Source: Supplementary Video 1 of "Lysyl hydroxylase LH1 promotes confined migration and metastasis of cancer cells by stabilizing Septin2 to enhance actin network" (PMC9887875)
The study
The authors ask whether lysyl hydroxylase 1 (LH1), an enzyme that hydroxylates lysines, plays a part in how liver and pancreatic cancer cells migrate through tight spaces. They use microfluidic chips with low-ceilinged channels to mimic confined spaces in tissue.

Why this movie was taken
It compares two versions of the human liver cancer line SK-Hep1, which has low LH1 of its own, in the collective confined migration chip. Left panel, SK-Vector: control cells with vector. Right panel, SK-LH1: cells overexpressing LH1 through a lentivirus. Greyscale transmitted-light images, no fluorescent marker. Cells were loaded into the inlet of a fibronectin-coated PDMS chip; straight lines are chip edges, but the regions are not labelled. Channel height is given as 6 µm in the results and 4 µm in the methods. The methods state imaging every 30 min for 48 h; the printed clocks span about 45.7 h (left) and 47.8 h (right), so the panels may not be exactly synchronised. Red scale bar 100 µm.

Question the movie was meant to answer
Do control and LH1-overexpressing cells differ in whether, when and how far they move into the confined space?

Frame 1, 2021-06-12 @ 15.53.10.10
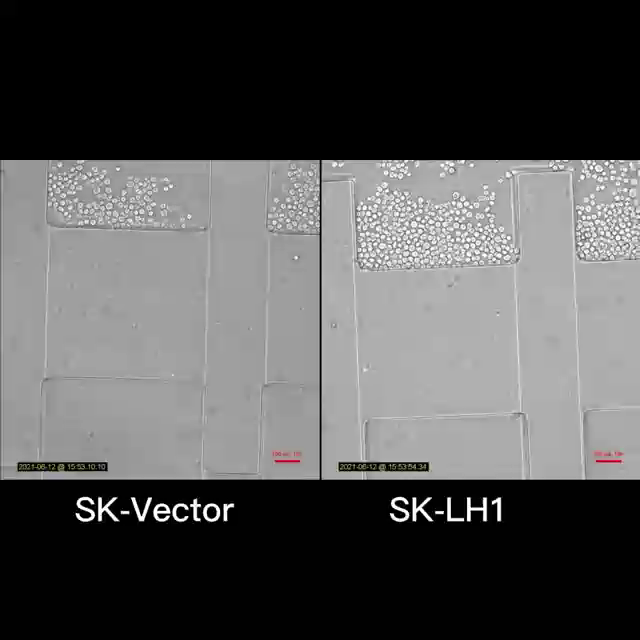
These SK-Hep1 liver cancer cells have recently been loaded and have not yet begun to migrate: in both panels they are round and bright-edged, with no visible spreading or protrusions. They stop at a straight chip edge, and the space beyond is essentially empty, so that edge is probably the step down into the low-ceilinged region. The rounded cells are roughly 20 µm across, several times the stated 4–6 µm height, so entry would require them to flatten body and nucleus.

Normally such cells bind fibronectin through integrins, spread, push out actin-driven protrusions and use actomyosin contraction to pull the nucleus, usually the stiffest part, after them. Neighbours that stay attached can advance as a sheet. LH1 is best known for hydroxylating collagen lysines in the endoplasmic reticulum; the experiment asks whether raising it in a low-LH1 line changes when and how far cells invade the confined space.

The starting populations are not matched. SK-LH1 cells are packed several rows deep against the entrance, whereas SK-Vector cells are sparser, with much of one side bare. Crowding could itself promote contact and forward movement, so a later difference could not be credited to LH1 from this movie alone.

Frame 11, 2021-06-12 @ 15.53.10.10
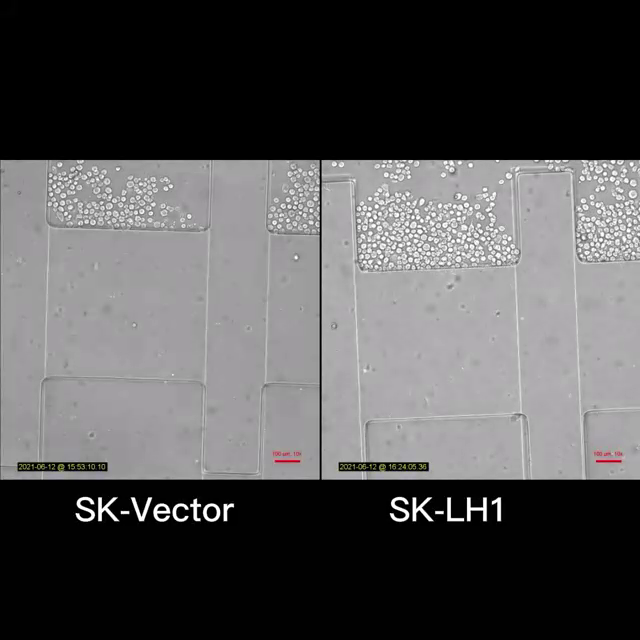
Some SK-LH1 cells have started to attach and spread, about 30 min into their recording. Most are still round and bright-edged, but a few at the rear of the pack and in its looser part are now teardrop-shaped or have pointed ends, and small grey gaps or flattened patches have opened between formerly tight neighbours. Integrins are probably engaging the fibronectin coat and Rac/Arp2/3-driven actin is pushing out the first protrusions; a cell that thins as it spreads also loses its bright rim. Settling or residual flow could account for some of the loosening, but less easily for the tapered shapes.

No cell has crossed the entrance, and the first shape changes are clearest where there is free floor, so this looks like adhesion rather than directed invasion.

The SK-Vector clock has not advanced, so its unchanged round cells are the same time point. This is not evidence that LH1 speeds spreading.

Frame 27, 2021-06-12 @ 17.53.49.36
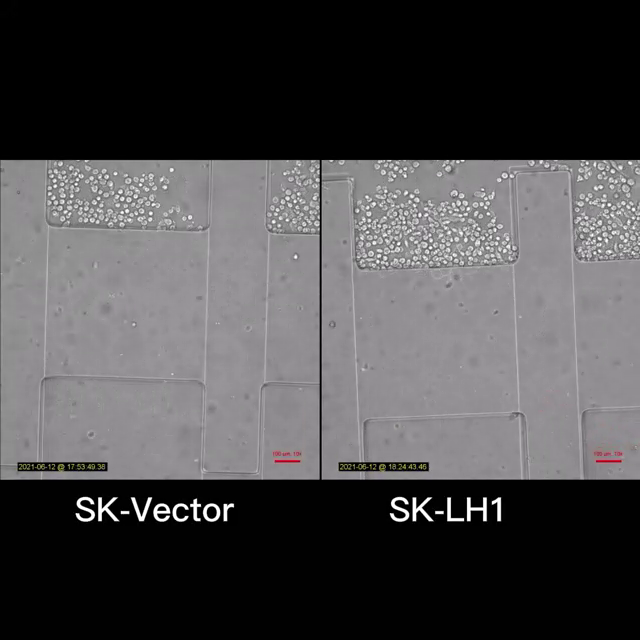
SK-LH1 cells have started to probe the confined space. Along the middle of the entrance, several faint, rounded outlines now extend a short way beyond the edge, while the bright cell bodies remain behind it. These are probably lamellipodia, thin actin-driven sheets that fit under the low ceiling long before the nucleus has to. Their passage past the edge supports reading it as the step into the low channel. Behind them, many cells have become elongated or flattened, so adhesion has spread through the pack, though round cells remain.

SK-Vector cells are also attaching: some near the sparse side have lost their bright rims and become irregular or clustered, but I see no clear protrusion past their entrance.

The SK-LH1 clock runs about 30 min ahead, yet its first faint outlines were already appearing near 17:54, the current SK-Vector time. The lead is therefore probably real, but LH1 and denser packing at the entrance could each explain it.

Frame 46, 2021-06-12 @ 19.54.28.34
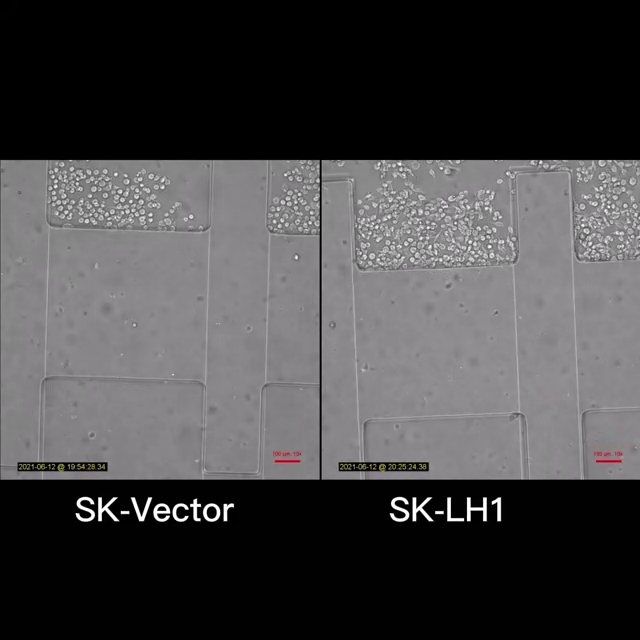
SK-LH1 cells keep spreading in the inlet while a few continue to probe the confined space. Over two hours many more become elongated, angular or flattened, especially in the looser rear and middle of the pack, with grey floor opening between them. This probably reflects maturing integrin adhesions and actin-driven spreading.

The faint outlines beyond their entrance have not gone. Around the middle they change from rounded fronts to a fan of thinner processes about 30-40 µm long, and to one side a pointed process now reaches about 50 µm. This looks like protrusions that turn over but keep some hold under the low ceiling. No cell body has followed, so no nucleus has yet been squeezed.

SK-Vector cells remain mostly round and bright-edged, apart from a few irregular ones near the sparse side, and none crosses. At a matched clock of about 19:54, SK-LH1 cells are visibly more spread and only they have processes in the gap. Crowding limits free floor, so density alone explains the spreading less easily, but unequal loading time or fibronectin coating could.

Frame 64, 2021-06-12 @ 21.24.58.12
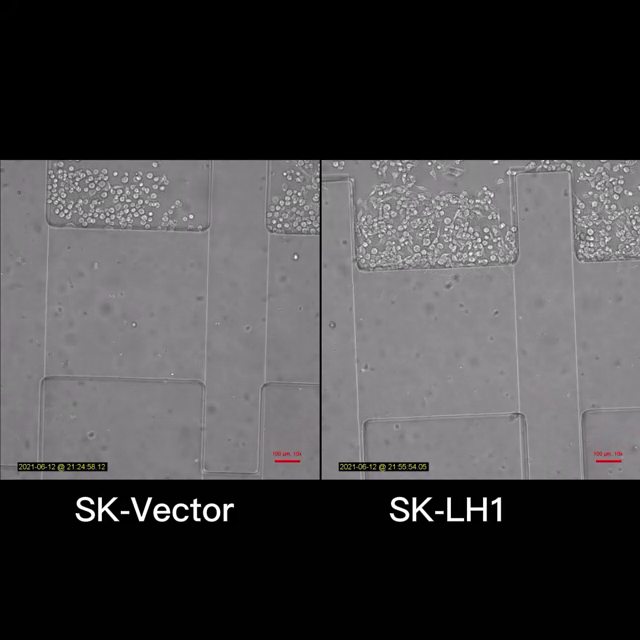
SK-LH1 cells continue to shift from round and loosely attached to polarised, mostly still within the inlet. Over about 90 min more of them become spindle-shaped or angular, most clearly at the rear and sides of the pack, where they have free floor. Front-rear polarity is probably emerging as Rac-driven protrusion and Rho-driven contraction separate to opposite ends of each cell. Round cells persist among them, perhaps unattached, lying on neighbours or rounded for division. Faint processes stay beyond the entrance, about 30-50 µm long, and now arise at several places along it rather than only in the middle. They branch and move but are not lost, so probing is sustained. No cell body follows, so nuclear entry has not begun.

SK-Vector cells barely change: most stay round and bright-edged, with a few irregular ones near the sparse side, and none crosses. At a matched clock of about 21:25 the spreading gap therefore persists. Adherent cells commonly spread on fibronectin within an hour or two, so more than five hours of rounding suggests weak adhesion, patchy coating or poor recovery after loading. A later difference in entry could partly reflect this delay, rather than ability to squeeze.

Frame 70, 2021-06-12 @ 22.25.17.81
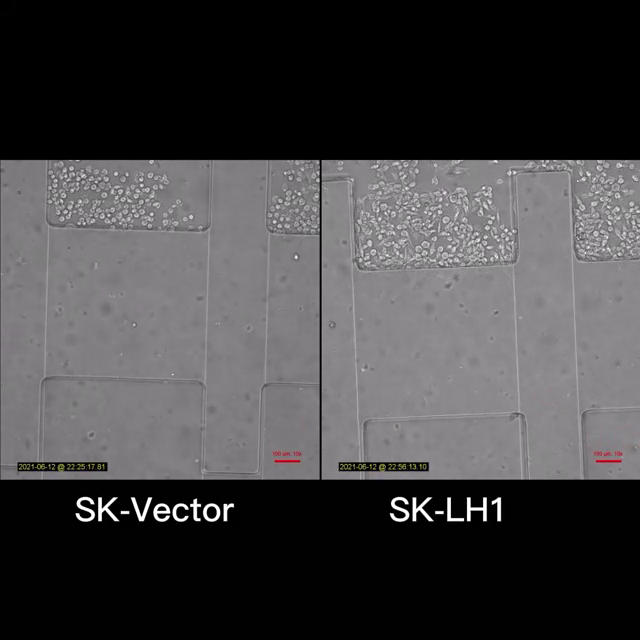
SK-LH1 cells keep a foothold of thin processes in the confined space during this hour, but no cell body goes in. The processes persist along the middle and one side of the entrance, about 40-50 µm long, changing shape without retracting, so adhesions there are probably being renewed as protrusions turn over. Inside the inlet, spindle-shaped and angular cells change outline and rearrange among round neighbours, with grey floor opening and closing between them and no shared direction toward the low channel.

SK-Vector cells remain mostly round and bright-edged. A few near the sparse side shift or change shape, but most hardly move, which fits weak spreading and little traction. Their steady positions also argue against strong flow through this inlet.

At a matched clock of about 22:25, the clear differences are spreading, local motility and shallow probing, not passage through confinement. Because no nucleus has been challenged by the low ceiling, LH1's effect on squeezing remains untested here.

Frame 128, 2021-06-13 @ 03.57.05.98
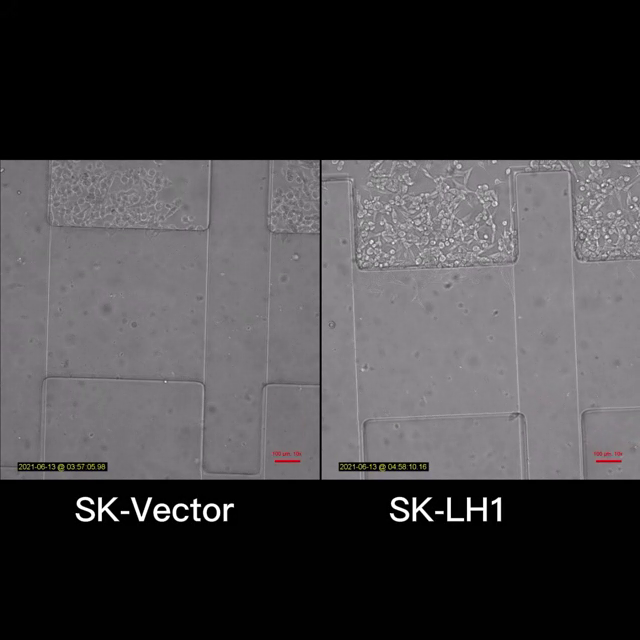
SK-LH1 cells have begun to enter the confined space in earnest. The short processes at the entrance lengthen over several hours into thin branching outlines across much of its width, and the foremost now reaches roughly 145 µm beyond the edge, still joined to the entrance by a thread. They are faint, as expected of cell parts flattened under the low ceiling without a bright rounded rim. Actin-driven protrusions have probably gained adhesions stable enough to pull against. Some outlines may be whole cells, but I cannot identify nuclei, so nuclear passage is unproven.

SK-Vector cells also start to spread, but later: between about 00:00 and 03:00, in unchanged focus, more of them become irregular or pointed and the round share falls by about half. Their bright rims then vanish abruptly after 03:00, but debris and chip edges change contrast together, so that step is a focus shift. The new plane shows still-crowded, partly rounded cells and a few outlines some 30-35 µm past the edge, whose start cannot be dated.

At a matched clock near 03:57, SK-LH1 already reaches about four times as far, though denser packing remains an alternative.

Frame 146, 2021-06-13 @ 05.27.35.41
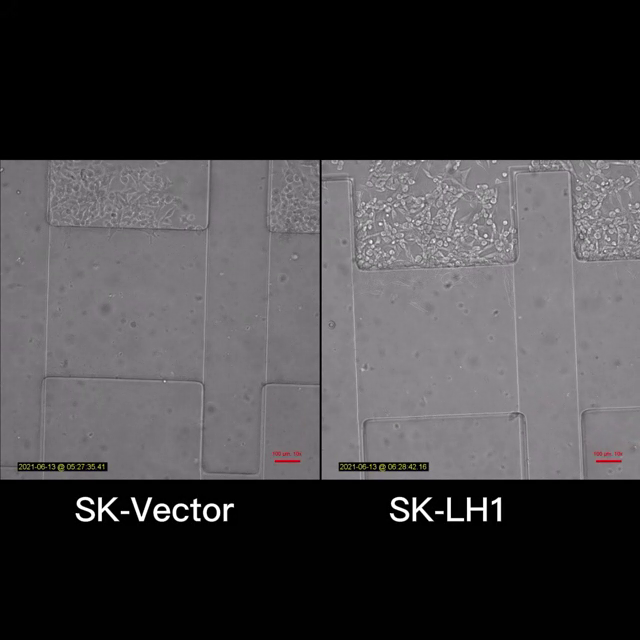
At least one SK-LH1 cell has probably moved wholly into the confined space. The foremost branching outline loses the thread joining it to the entrance, draws in its processes, then becomes a compact, elongated shape. It probably released or retracted its rear and brought its flattened nucleus through, but the nucleus is unresolved and a very thin tail could be missed. The cell reorients as much as it advances, its tip moving only from about 145 to 175 µm. A second long outline follows the side wall to a similar depth, still reaching back to the entrance. Other faint outlines persist and change shape behind, mostly as separate pieces. This suggests loosely connected entry rather than a cohesive sheet. Many bright, round cells remain in the inlet.

SK-Vector cells look more angular and interwoven, and a few thin protrusions now reach up to about 60 µm past their entrance, more clearly than before. They can therefore probe the gap, though I see no separate cell inside.

At a matched clock near 05:27, SK-LH1 still reaches farther, but the unequal starting density remains a competing explanation.

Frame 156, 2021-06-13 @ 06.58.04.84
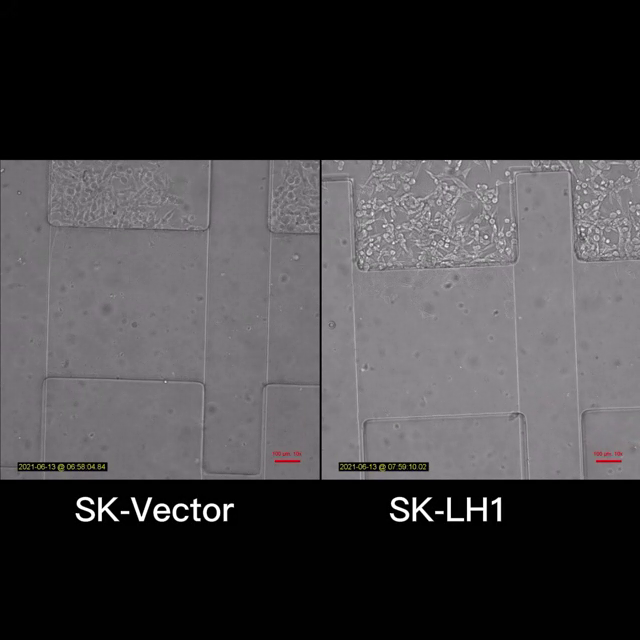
SK-LH1 cells hold and slightly extend the ground they gained in the confined space. Over about 90 min the separate leader moves its tip from roughly 175 to 200 µm, and the long outline by the side wall draws up into a rounded, flattened shape about 130-200 µm in, with no clear link to the entrance. This is probably a second whole cell that has freed its rear. Faster progress probably still lacks coordinated traction, since cells there extend and retract processes in several directions. The outlines remain scattered, again favouring loose, individual entry over a cohesive sheet. In the inlet, more cells are elongated or broadly flattened, though many round ones remain.

SK-Vector cells also gain a little. One process lengthens to about 65-70 µm while its neighbour fades, and a new slender outline creeps along the side wall to about 100 µm. I see no separate cell inside yet.

At a matched clock near 06:58, SK-LH1 reaches about twice as far; the unequal starting density remains unresolved.

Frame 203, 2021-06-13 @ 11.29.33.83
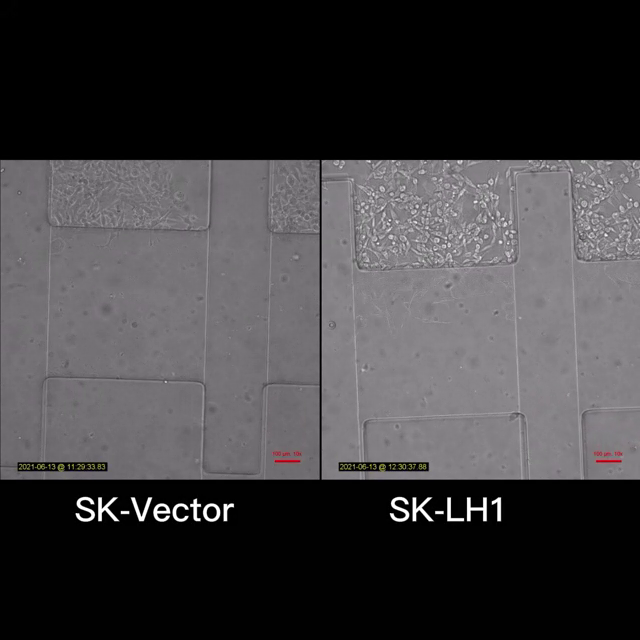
SK-LH1 cells now extend their invasion, more by adding cells and processes than by driving one leader forward. Over about 4.5 h, the faint outlines spread across most of the entrance width and lengthen into thin, branching shapes. The former leader stretches mainly parallel to the entrance at about 210-220 µm, while newer processes behind it point inward and overtake it, taking the front to roughly 260 µm. This suggests protrusions gripping in several directions, with only partly aligned traction. Outlines now overlap in places, but gaps remain, so a connected sheet is still not shown.

SK-Vector cells have begun a clearer entry. The slender outline by the side wall broadens, leaves the entrance and, by about 10:30, draws up into a rounded, flattened shape reaching about 100 µm. It is probably the first whole control cell inside, though its nucleus is unresolved. A branching cell nearer the middle reaches about 75-80 µm, and inlet cells become spindle-shaped and spread into the bare side.

At a matched clock near 11:30, control entry therefore looks delayed by some hours and shallower, not absent. The SK-Vector inlet is now well populated near the edge, so current cell shortage explains the gap less well; unequal starting density still could.

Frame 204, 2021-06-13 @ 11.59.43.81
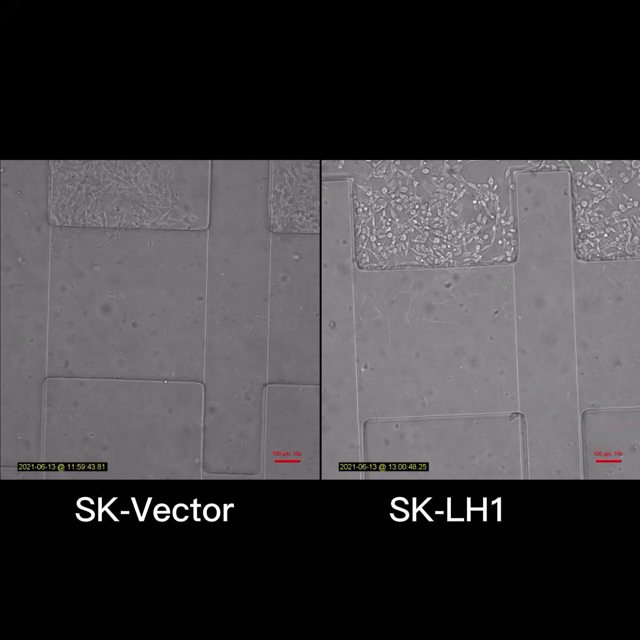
Over this half hour, SK-LH1 cells mostly hold their position in the confined space, but at least one thin process at the front lengthens straight inward. It takes the farthest visible point from roughly 260 µm to about 300 µm past the entrance. That is quick for a whole cell with a squeezed nucleus, so it is more likely a slender actin-driven extension than a cell body advancing, and its tip is faint enough that the distance is approximate. A neighbouring process stays stretched parallel to the entrance, so traction is still not aligned among cells. Behind them, inlet cells rearrange around patches of open floor, and many round cells remain.

SK-Vector cells keep their rounded cell by the side wall at about 100 µm and a branching cell somewhat shallower, without a clear gain. The space farther in remains empty of recognisable cells, so their entry has not become deep invasion. At a matched clock near 12:00, SK-LH1 reaches about two and a half times as far, with the density caveat unchanged.

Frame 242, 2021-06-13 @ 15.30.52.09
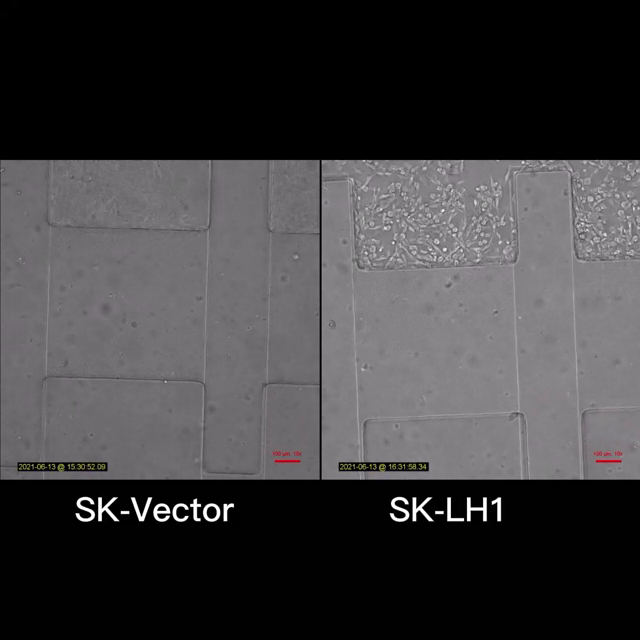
SK-LH1 cells keep invading while they can be followed. Until about 14:31 on their clock, more branching processes fill the area behind the front, several point inward, and the one lying parallel to the entrance loses that orientation. The farthest outline, now broadened into a rounded front, reaches roughly 330 µm, only slightly beyond the earlier thin process, so followers are catching up more than a leader is racing ahead. Traction is probably becoming better aligned, still through separate cells rather than a proven sheet.

Their outlines then almost vanish by 15:31, but this cannot be read as retreat or death: SK-Vector inlet cells fade at the same point in the movie, though its clock is an hour behind, so lost image detail is likelier. Inlet SK-LH1 cells remain, many elongated.

SK-Vector cells show no clear deeper entry before the fade; the rounded cell by the wall and the branching cell stay within about 100 µm. The last fair comparison, near 13:30, still favours SK-LH1; afterwards an apparently empty channel proves nothing for either line.

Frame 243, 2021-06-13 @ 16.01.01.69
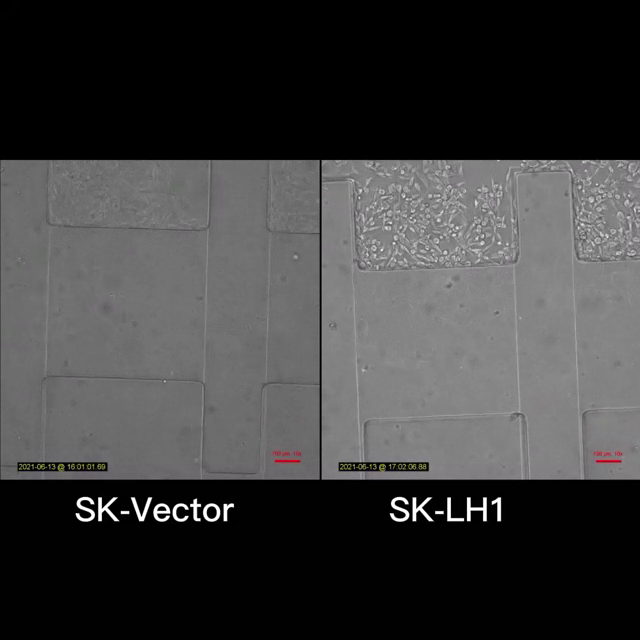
SK-LH1 cells have probably stayed in the confined space through the fade. By 17:02 on their clock, a few very faint, thin outlines are visible again beyond the entrance, including one lying roughly parallel to it about 350 µm in. If it is a cell, its front has gone little beyond the earlier 330 µm, but the outlines are too weak to tell a cell body from a process or to time the advance. Their partial return supports lost contrast over retreat or death. In the inlet, elongated cells shift slightly among many round ones, so local adhesion turnover probably continues.

SK-Vector cells give no evidence of deeper entry. Their inlet shows a faint, dense weave of elongated cells, consistent with a spread population, but nothing recognisable lies past the entrance. Debris and chip edges far from any cells also change contrast, so this apparent emptiness remains uninformative and the two lines cannot be compared fairly here.

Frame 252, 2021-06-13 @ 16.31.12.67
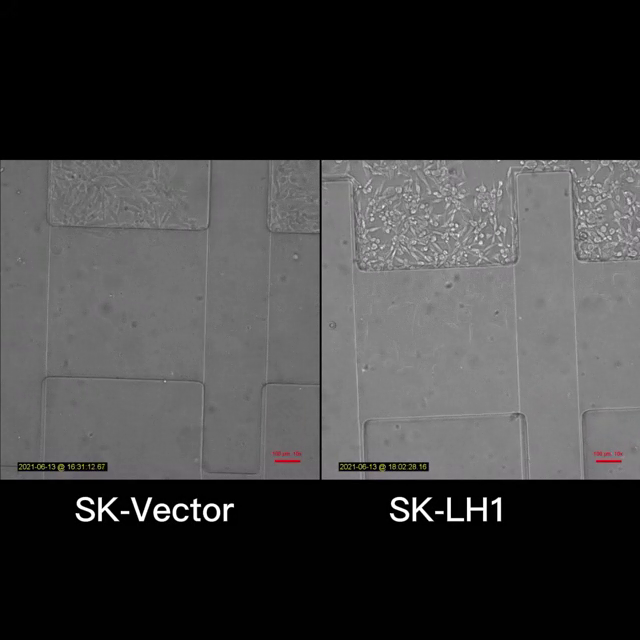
SK-LH1 cells did stay in the confined space through the fade. In the hour to 18:02 on their clock, thin, branching outlines reappear at many depths across it, far too quickly for fresh entry, so returning contrast is revealing cells already there. Several processes between about 200 and 300 µm in lie along the channel, suggesting that traction there points partly inward. The farthest outlines, roughly 400 µm in, were probably reached during the fade. Similar outlines reach close to 200 µm into the neighbouring channel, so entry is not confined to one gap. Gaps between outlines still favour loosely connected migration, and nuclei remain unresolved.

SK-Vector inlet cells also regain detail and prove to be densely packed, mostly spindle-shaped and well spread, so poor adhesion no longer explains their short reach. The rounded cell by the side wall is still about 100 µm in, and otherwise only faint processes pass their entrance by a few tens of µm. Weaker contrast could hide deeper cells, but at 16:31 they still appear well short of where SK-LH1 was before 14:31. Starting density remains a competing explanation.

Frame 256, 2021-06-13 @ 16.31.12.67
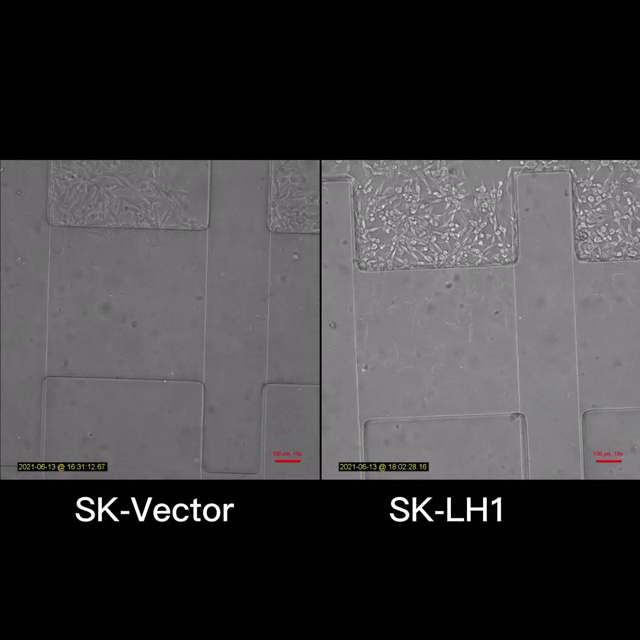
No biological time has passed, because both clocks are unchanged. The slightly clearer outlines are the same cells rendered in more detail, not new protrusions or entry.

The sharper view supports the last reading. SK-LH1 cells lie in the confined space as thin, branching, separate outlines at many depths, the farthest about 400-420 µm in, roughly two-thirds of the way to the opposite chip edge. Some processes point along the channel and others across it, so traction is probably only partly aligned, and the gaps between outlines still favour loosely connected migration over a sheet.

SK-Vector cells are densely spread in their inlet. The rounded cell beside the wall, about 100 µm in, is again the deepest, and the short processes past the entrance elsewhere are a little easier to see, some reaching 50-70 µm. Control entry remains much shallower at these unmatched clocks, with SK-LH1 about 90 min ahead.

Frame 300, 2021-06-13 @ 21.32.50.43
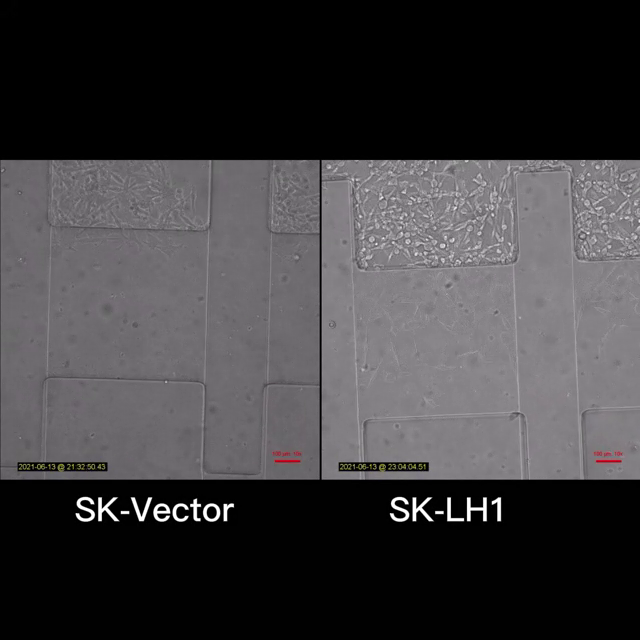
SK-LH1 cells have nearly crossed the confined space. Over five hours their front moves from roughly 400-420 µm to about 550 µm past the entrance, close to 30 µm/h, and a small branched cell is now within some 40-50 µm of the far chip edge. Around 20:33 on their clock a brief focus change shows angular bodies with long, tapered processes at many depths. Many outlines are therefore whole flattened cells, making nuclear passage likely although nuclei remain unresolved. Some touch through processes while the leaders stay apart, which suggests a loose network rather than a sheet. Processes point along and across the channel, so actomyosin pulling is probably still only partly aligned. Round cells persist in the inlet, some perhaps dividing or poorly attached.

SK-Vector cells now send thin outlines across much of their entrance width, to about 115 µm. They multiply and lengthen between successive images, so this is probably real entry and not only sharper contrast.

At a matched clock near 21:30, SK-LH1 reaches more than four times farther. This fits LH1 aiding confined migration, but the denser starting pack could still contribute.

